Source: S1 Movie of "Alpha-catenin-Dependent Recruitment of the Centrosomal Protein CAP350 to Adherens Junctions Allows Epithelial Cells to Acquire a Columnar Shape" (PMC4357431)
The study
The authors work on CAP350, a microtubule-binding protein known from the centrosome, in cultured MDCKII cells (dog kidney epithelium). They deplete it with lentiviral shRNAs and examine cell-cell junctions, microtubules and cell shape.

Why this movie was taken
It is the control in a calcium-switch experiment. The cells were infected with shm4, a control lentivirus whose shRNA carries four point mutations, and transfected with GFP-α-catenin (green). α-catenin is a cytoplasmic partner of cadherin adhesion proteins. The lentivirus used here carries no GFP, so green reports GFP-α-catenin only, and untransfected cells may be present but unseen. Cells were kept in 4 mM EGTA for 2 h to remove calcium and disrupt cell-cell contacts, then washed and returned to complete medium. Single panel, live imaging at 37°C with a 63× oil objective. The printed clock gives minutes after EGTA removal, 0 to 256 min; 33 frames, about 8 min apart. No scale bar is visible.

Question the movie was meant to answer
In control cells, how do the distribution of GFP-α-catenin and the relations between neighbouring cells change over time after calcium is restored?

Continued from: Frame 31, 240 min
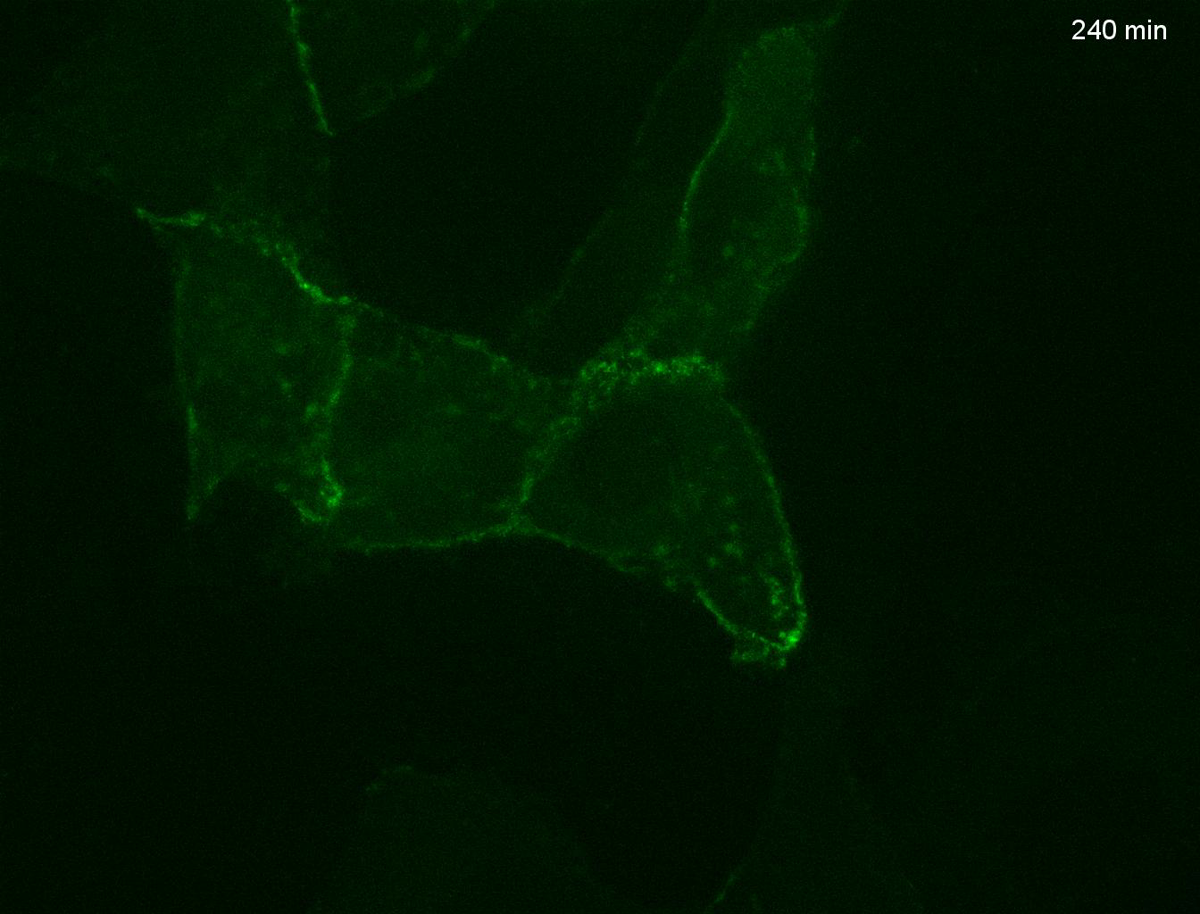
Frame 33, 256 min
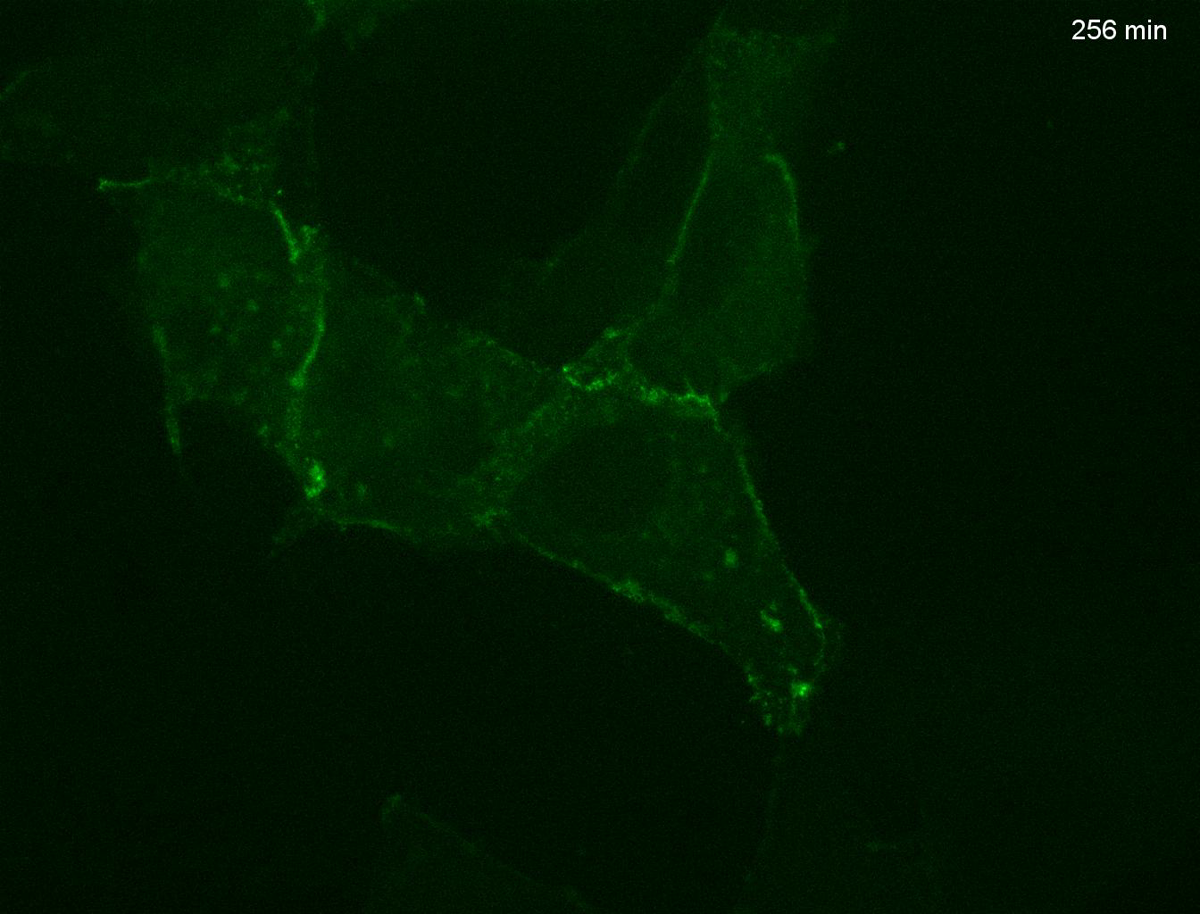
The control cells end the recording still joined, holding contact while they pull in opposite directions. The lower left cell and its junctions shift toward the upper left pair, while the lower right cell stretches the other way into a longer, straighter-sided wedge. These opposing movements argue against simple drift and suggest that the adhesions bear load.

Under this strain the upper lower left–middle border sharpens into a smooth α-catenin line, with a compact focus at its lower corner. The right-hand–lower right band loosened at 248 min, then tightened into a thin, bright line at its outer half. The middle–lower right border instead spreads into a diffuse punctate strip, so its filling in at 240 min did not last; a sloping, overlapping interface probably explains this. The upper left–lower left band breaks up, scattering puncta into the upper left cell.

Over four hours, isolated contacts became a connected group with α-catenin-rich borders, but not a settled sheet. Internal puncta persist, and no neighbour exchange was completed.

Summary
Control MDCKII cells rebuild adhesion when returned calcium lets surface cadherins bind between neighbours. α-Catenin links those complexes to actin, so contacts can grow and bear tension. At 0 min the labelled cells were mostly separate, with diffuse cytoplasmic GFP-α-catenin, central puncta, a few contact foci and rims on some free edges. By 8–16 min, α-catenin gathered where cells touched, and spreading cells extended some points into lines. By 32–40 min, most labelled cells formed a connected group, and separate clusters were merging into continuous borders, while the lower right cell's free-edge band collapsed into puncta that moved inward by 48 min. From 48 to 96 min, borders straightened, met at shared corners and gave several cells polygonal outlines, probably under actomyosin tension. From about 120 min, junctions did not settle: individual borders frayed into puncta, regathered, shortened or lengthened while cells changed shape. By 256 min the cells remained joined but stretched in different directions, with thin lines beside diffuse, punctate strips. Internal puncta persisted, and I saw no completed neighbour exchange.

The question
After calcium returns, α-catenin shifts from a largely diffuse distribution with few contact foci to discontinuous puncta, then lines along borders. Although the field dims overall, the brightest structures, mostly borders and cell edges with some internal puncta, rise from about 1.9 times typical cell signal at 0 min to 2.8 times at 96 min and about 3.4 times by 224–256 min, so relative enrichment is real and not just brightness change. Neighbours go from separate or point-touching to sharing long interfaces and corners. The frames at 0, 8, 16, 40 and 96 min show this clearly; those at 120–256 min show that the cells stay connected while individual borders remodel. The movie therefore answers the question clearly for contact formation and relative redistribution, but not for where junctional protein comes from or for final maturation. Focus varies, height is unseen, and unlabelled neighbours may be missed. One small control group also cannot show what CAP350 does.

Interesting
First, established borders repeatedly scatter and regather, as between the lower left and middle cells at 120–128 min. Interfaces may tilt and then straighten under tension. I am confident of the pattern, less of the cause; fast z-stacks with membrane and myosin markers, plus mild myosin inhibition, could test it.

Second, α-catenin lines apparently open margins, notably beneath the lower left cell from 32–40 min and along the middle cell's upper edge, where much of the line remained at 120 min after the upper left cell's tail withdrew. Tensed free cortex may hold α-catenin, perhaps independently of cadherin, or unseen neighbours may lie there. My confidence in the cause is low; a membrane dye, E-cadherin and actin labelling, and laser cutting could separate these.

Third, internal puncta outlast junction assembly. In the lower right cell, some appear when its thick outer band breaks up at 32 min, then lie well inside by 48–56 min, so free-edge complexes are a likely source; fewer stand out after about 200 min. They may be endocytosed or recycling complexes, or overexpressed protein aggregates. The inward shift is fairly certain, identity is not; Rab11, Golgi and E-cadherin co-labelling, with photoconversion, would test whether they feed junctions.

